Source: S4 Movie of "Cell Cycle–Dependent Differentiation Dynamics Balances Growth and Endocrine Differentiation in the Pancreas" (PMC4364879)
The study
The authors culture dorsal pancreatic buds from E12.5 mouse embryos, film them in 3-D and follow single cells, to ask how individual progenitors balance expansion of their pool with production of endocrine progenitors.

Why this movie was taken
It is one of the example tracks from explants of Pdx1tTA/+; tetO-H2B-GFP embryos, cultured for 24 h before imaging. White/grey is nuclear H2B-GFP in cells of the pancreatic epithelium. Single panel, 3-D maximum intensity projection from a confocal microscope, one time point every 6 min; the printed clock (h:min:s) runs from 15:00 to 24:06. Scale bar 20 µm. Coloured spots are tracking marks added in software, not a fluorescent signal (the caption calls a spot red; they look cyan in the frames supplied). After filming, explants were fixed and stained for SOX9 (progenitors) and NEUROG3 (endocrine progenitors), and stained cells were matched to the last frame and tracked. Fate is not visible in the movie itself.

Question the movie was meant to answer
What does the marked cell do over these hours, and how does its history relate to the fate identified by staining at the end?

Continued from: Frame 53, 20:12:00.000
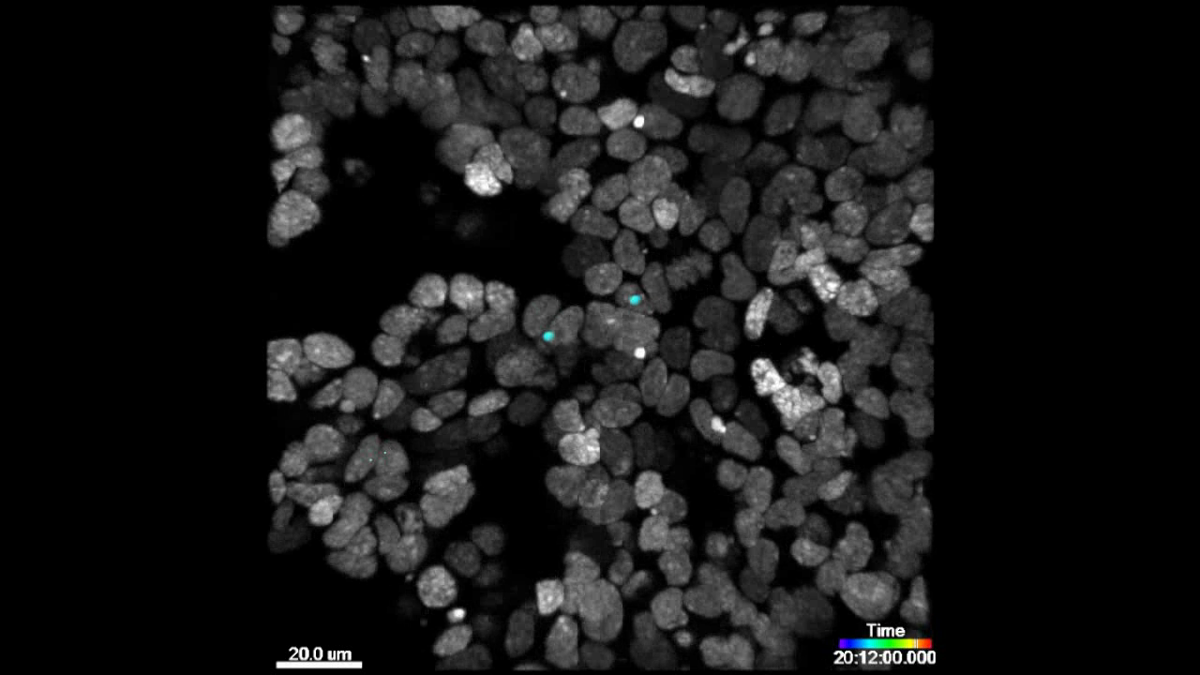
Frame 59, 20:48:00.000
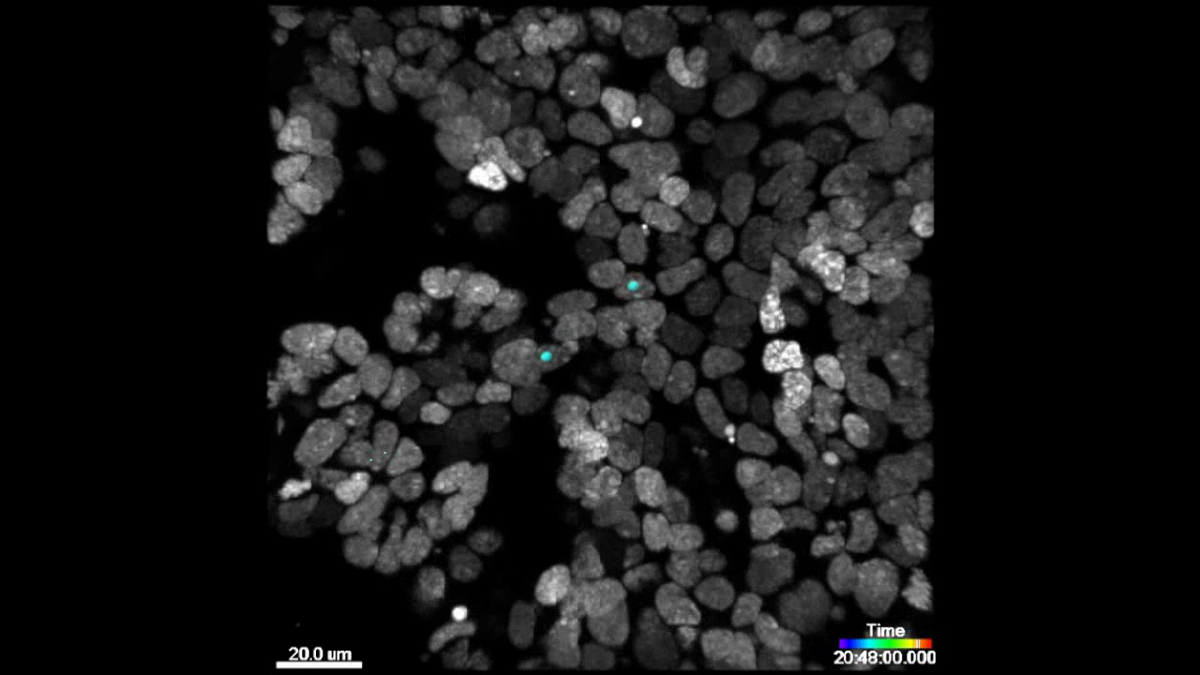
The marked progenitor's daughters are dispersing further, both still in interphase. They hold at about 22 µm until 20:24, then reach 26 µm by 20:48 as the lower daughter slips away along the cord, while neighbouring nuclei lie between them. Changing neighbours, or nuclei moving within long cell bodies, explains this better than shared drift. The pattern is pause and step, as if local crowding limits when cells can pass one another. Their fates remain unreadable.

Renewal goes on too. The ragged plate beside the upper daughter has split by 20:18 into two compact sets about 12 µm apart, so anaphase began within the last 6 min; by 20:24-20:30 both sets have swollen into smooth sister nuclei. In the lower-left epithelium, clumped chromosomes at 20:42 draw into a compact mass by 20:48, probably nearing metaphase or beyond.

Cell loss continues beside the bright mottled nuclei to their right. Fragmented chromatin there collapses into a thin crescent by 20:24 and is gone by 20:42, probably an apoptotic cell being cleared, perhaps by engulfment. The bright nuclei themselves do not fragment, which fits strong reporter expression, but one is becoming notched by 20:48, so its health is uncertain. The dense body below the upper daughter also fades by 20:30.

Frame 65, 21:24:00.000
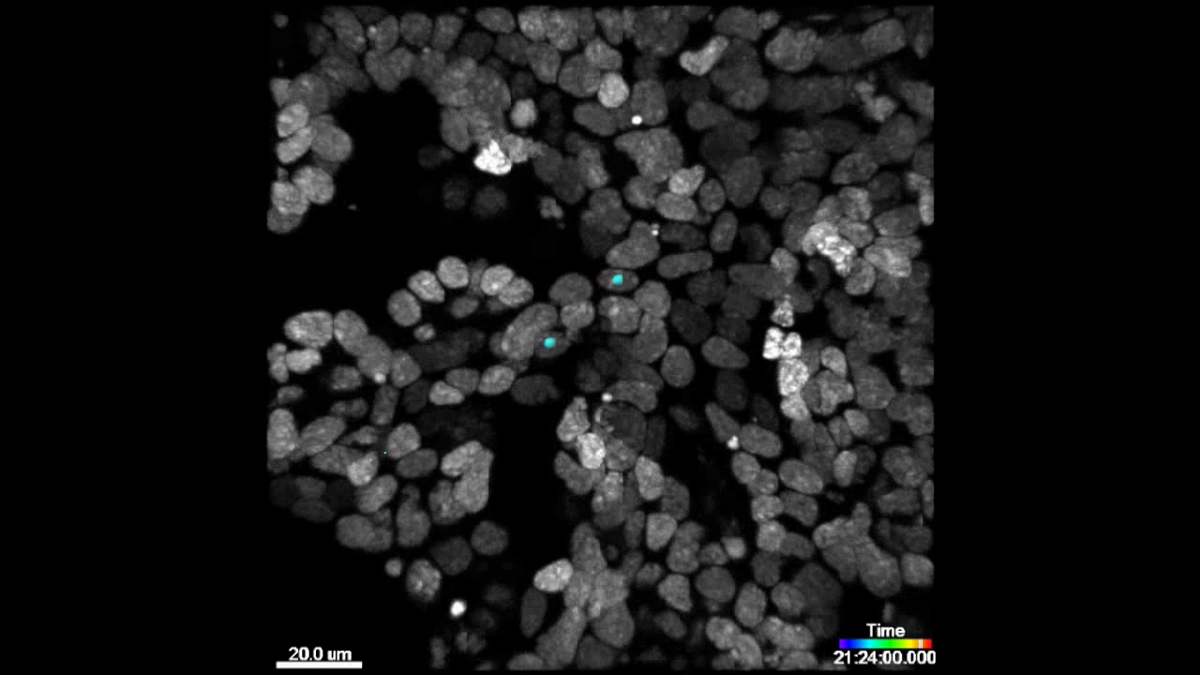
The marked progenitor's daughters have stopped dispersing and partly reversed, so their spread is not one-way. They hold near 26 µm until 21:06, then draw back to about 22 µm by 21:24 as each shifts toward the other, with neighbours still between them. Shifting tissue, or nuclei moving back within elongated cell bodies, could do this without neighbour exchange. Both remain dim and in interphase, and their fates stay unreadable.

At the outer left edge, another progenitor runs through mitosis. Its granular chromatin at 20:54 resolves into distinct threads by 21:00 and a ragged mass by 21:06, then packs into a bar at 21:18, as in metaphase. By 21:24 the bar has shrunk, with a second mass beside it, probably anaphase.

Clustered fragments above the marked pair appear by 21:06 and persist, dwindling, to 21:24, suggesting apoptosis. To the right, the notch in the bright mottled nucleus deepens until the chromatin lies in separate lobes, so this nucleus may be starting to die, although it has not condensed.

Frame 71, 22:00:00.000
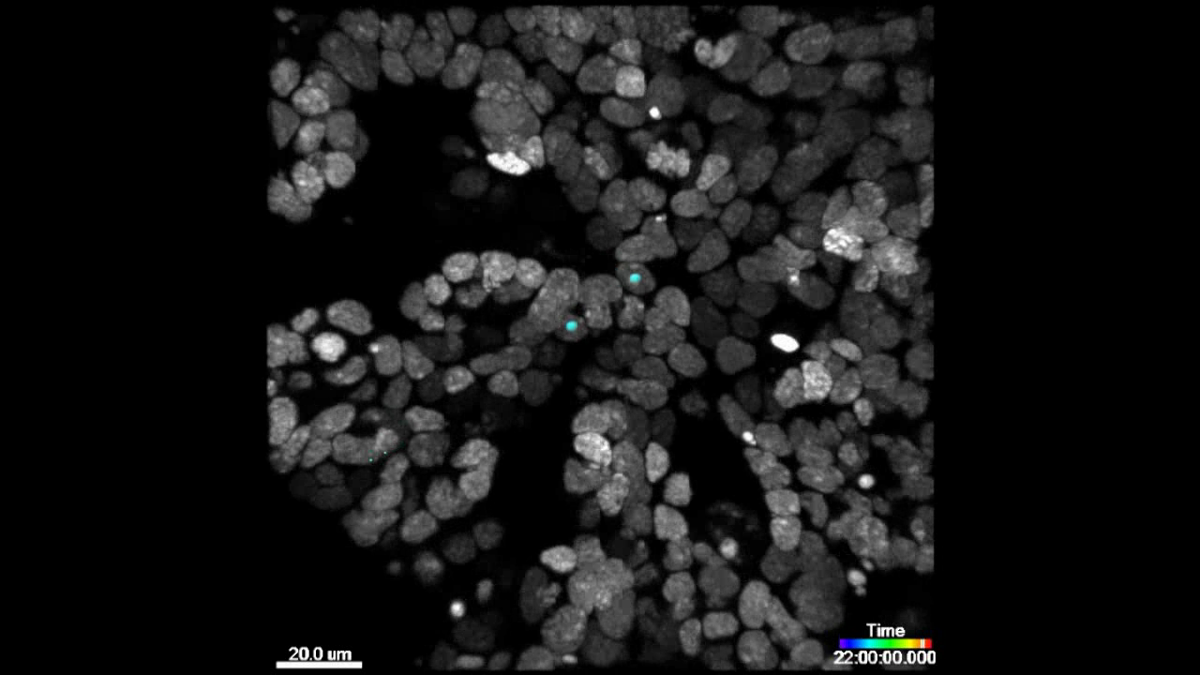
The epithelium is losing cells as well as making them, while the marked progenitor's daughters draw closer in interphase. Their separation falls from about 22 to 17 µm by 21:36, then stays near 17-18 µm. Earlier dispersal was therefore partly reversible, through tissue deformation or movement within cell bodies; their fates remain unreadable.

The cleft bright nucleus right of the pair is probably dying. Its chromatin curls into a C by 21:36 and a ring by 21:42, then collapses into a smooth, dense body by 21:48 and persists to 22:00 without splitting. In apoptosis studied elsewhere, caspases drive a similar ring-then-collapse sequence, though a prometaphase ring followed by an edge-on metaphase plate is possible. Near the lower-left edge, another ring becomes a crescent by 21:48 and a smaller body by 21:54, better fitting apoptosis.

Proliferation continues: above the upper daughter, a smooth nucleus resolves into a rosette by 21:48, then a ragged plate, probably aligning its chromosomes.

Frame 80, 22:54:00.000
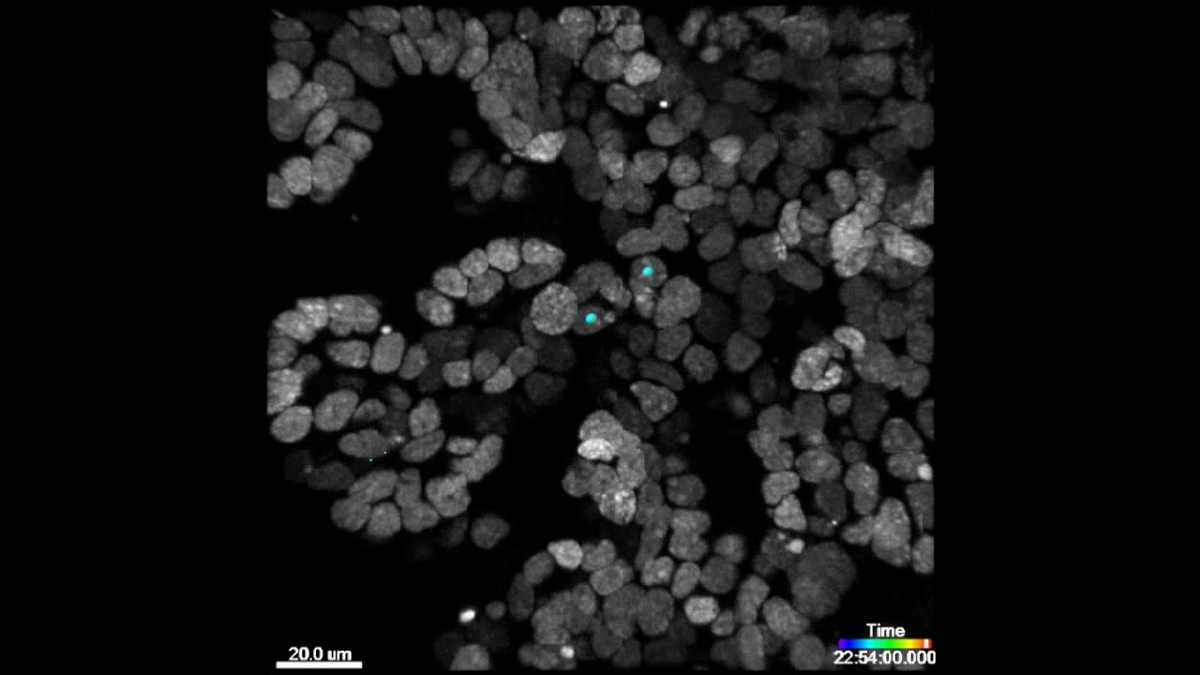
The epithelium keeps renewing itself around the marked progenitor's daughters, which stay in interphase about 15-20 µm apart. This separation rises and falls with little net change, so neither dispersal nor reunion dominates; their fates remain unreadable. Above the upper daughter, the ragged chromosome plate has split by 22:06 into two dense sets about 12 µm apart, so anaphase began within 6 min, and by 22:12-22:24 both are smoothing into sister nuclei. Beside the lower daughter, a large elongated nucleus has rounded up and turned coarsely granular by 22:54, probably in prophase as condensin compacts its chromosomes.

The smooth, dense body right of the pair shrinks after 22:00 and is gone by 22:24 with no sister sets visible. This favours apoptosis and clearance over metaphase, although movement out of the volume is possible. At the left edge, chromatin that is lumpy at 22:24 has broken into several small, dense bodies by 22:30, also probably apoptosis. Farther right, a bright nucleus becomes ragged by 22:12 and is gone by 22:24, fitting either division or death. Below it, another bright nucleus curls into a C by 22:36 and persists, so deformation around a neighbour is as plausible as early death.

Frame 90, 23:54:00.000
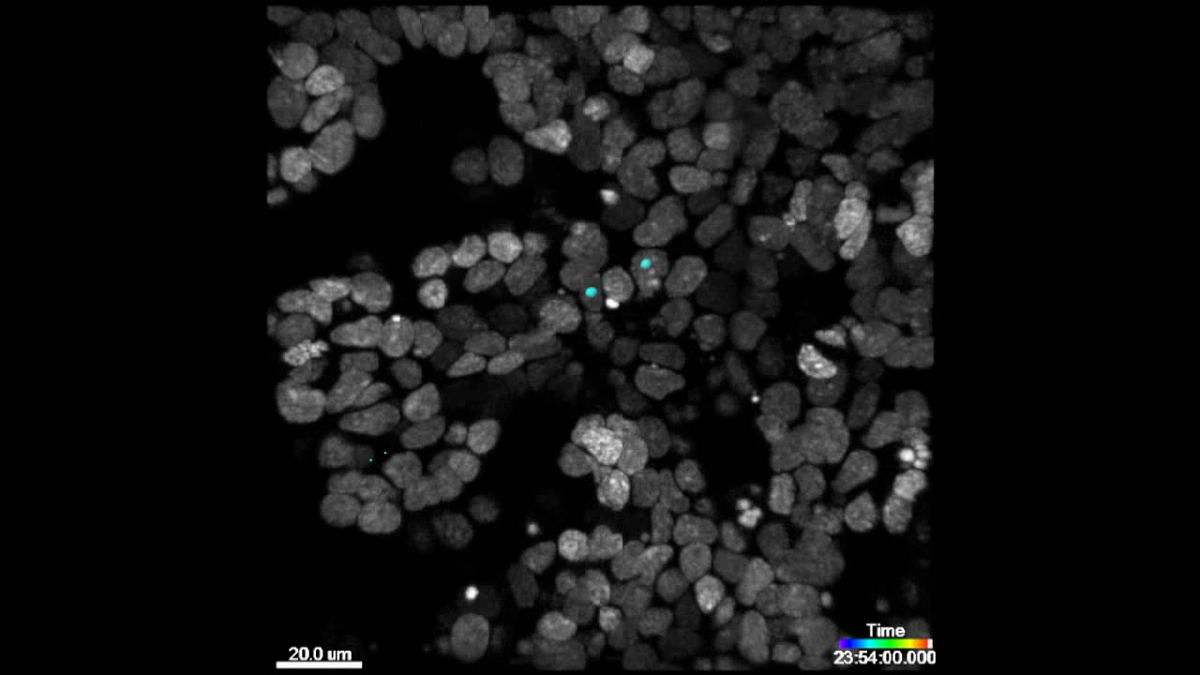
The marked progenitor's daughters draw closer while remaining in interphase. Their separation falls from about 17 to 13 µm by 23:24 and then stays near 13-15 µm, so the wider dispersal has largely reversed. Tissue compression or nuclei shifting within their cell bodies could explain this; neither reveals fate.

The neighbouring prophase cell does divide. Its chromosomes are distinct clumps at 23:00, form a ragged mass by 23:06 and two dense sets about 13 µm apart by 23:12, consistent with rapid anaphase; smoother nuclei by 23:24 fit decondensation. At the outer left edge, another progenitor's chromosome threads at 23:24 become a rosette, then a ragged plate by 23:54, so it takes longer to align its chromosomes.

Cell loss continues too. Toward the lower right, a bright nucleus condenses to a crescent by 23:30, breaks into rounded globules by 23:36, and only a few smooth bodies remain by 23:54, strongly suggesting apoptosis. A small round body lies beside the lower daughter at 23:06 and again, brighter, from 23:30; it is probably an apoptotic remnant, separate from the intact daughter nucleus. Bright chromatin persists where the C-shaped nucleus lay without collapsing into small bodies, weakening early death there.

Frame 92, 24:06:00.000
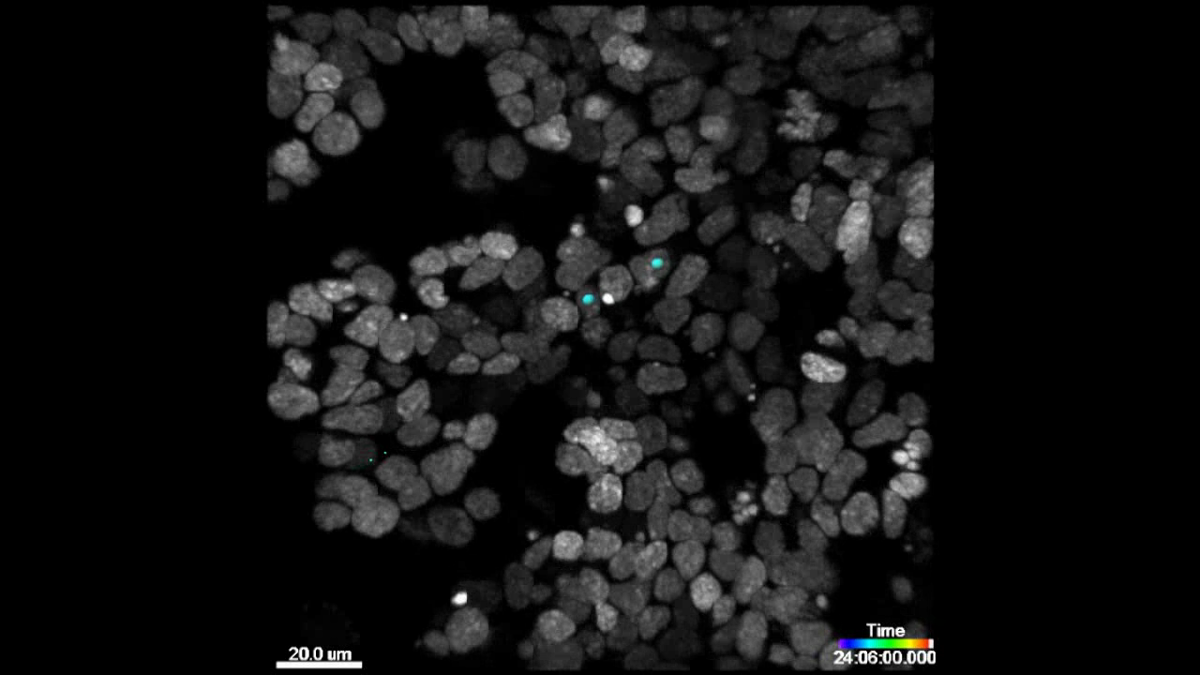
The film ends with the marked progenitor's two daughters still in interphase, about six hours after their birth, and neither has divided again. That is too short to show cell-cycle exit, since a progenitor could still be in its next cycle. Their separation rebounds from about 14 to 18 µm by 24:00 and holds, so the late approach was temporary, more like tissue and nuclear shifting than reunion. Whether they share a fate or diverge rests on the SOX9 and NEUROG3 staining.

Proliferation goes on. At the outer left edge, the ragged chromosome plate packs into a dense mass by 24:00, and only a smaller, dimmer mass is evident there at 24:06, consistent with mitotic exit, though separation was not seen. In the upper right epithelium, a granular nucleus resolves into clumped chromosomes by 24:00 and a spiky rosette by 24:06, fitting prophase to prometaphase.

Toward the lower right, the apoptotic globules break into smaller, dimmer pieces, probably as chromatin degradation proceeds.

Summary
In the pancreatic bud, SOX9-positive progenitors must multiply while some raise NEUROG3 and usually leave the cycle; Notch signalling between neighbours limits how many do (other work) [PMC4730293]. H2B-GFP reports chromatin, so the movie shows division and death but not fate. The marked progenitor stays in interphase until 17:36, condenses its chromosomes into a rosette by 17:42, and separates two sets between 17:54 and 18:00. Its sisters decondense and remain in interphase until 24:06. They spread from about 12 µm apart at 18:12 to 26 µm at 20:48, return to 13-15 µm by 23:24-23:54, and end about 18 µm apart, often with other nuclei between them. Tissue deformation, neighbour exchange or nuclear movement within cell bodies could explain this.

Around them, other progenitors divide throughout, with separated sister sets seen for example at 15:42, 16:30, 17:42, 18:48, 19:18, 20:18, 22:06 and 23:12. Other chromatin forms rings, shrinks or fragments, probably by apoptosis, most convincingly at 16:54-17:06 and 23:30-24:06. The epithelium therefore gains cells by division while apparently losing some; net growth cannot be read here, because the imaged depth changes at 19:30.

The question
The movie answers this partly. The history is clear: the marked cell divides once (rosette at 17:42, separated sets at 18:00, sisters at 18:12), and both daughters are followed for about six hours without dividing again or dying (18:12-24:06). Its link to fate is not shown. No frame reveals SOX9 or NEUROG3, and dimness, separation and six hours without mitosis fit either a cycling progenitor or a cell becoming endocrine. Two progenitors, two endocrine progenitors, or one of each all remain possible. Staining matched to the 24:06 frame must decide, and many such families are needed to link division history to fate.

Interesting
1. The sisters separate, then partly come back together. In the study's companion movie, a P/P and a P/N pair also drift apart and together (about 14-21 and 8-20 µm), so these swings are not a signature of one fate. If sisters exchange neighbours, each may receive different Notch signals. I am confident that their projected distance changes, but not of the cause or any effect on fate. A mosaic membrane label, 3-D tracking and a Notch reporter could test this.

2. Mitosis seems to vary in length. The marked cell goes from rosette to anaphase in about 12-18 min and the clumped cell of 19:06 in about 12 min, whereas the granular cell of 19:06 is still a rosette at 19:30 and a bar at 19:42. Slow chromosome attachment or spindle orientation could delay anaphase. Confidence is moderate, given few cells and 6 min sampling. One-minute imaging with spindle and kinetochore markers, plus checkpoint inhibition, could test it.

3. Probable apoptosis accompanies division, with globules at 23:36 breaking into smaller pieces by 24:06. This could be normal culling or stress from culture, light or the reporter. I am fairly sure of death there, but unsure of its cause. A live caspase reporter, unimaged explants and fresh buds would separate these.

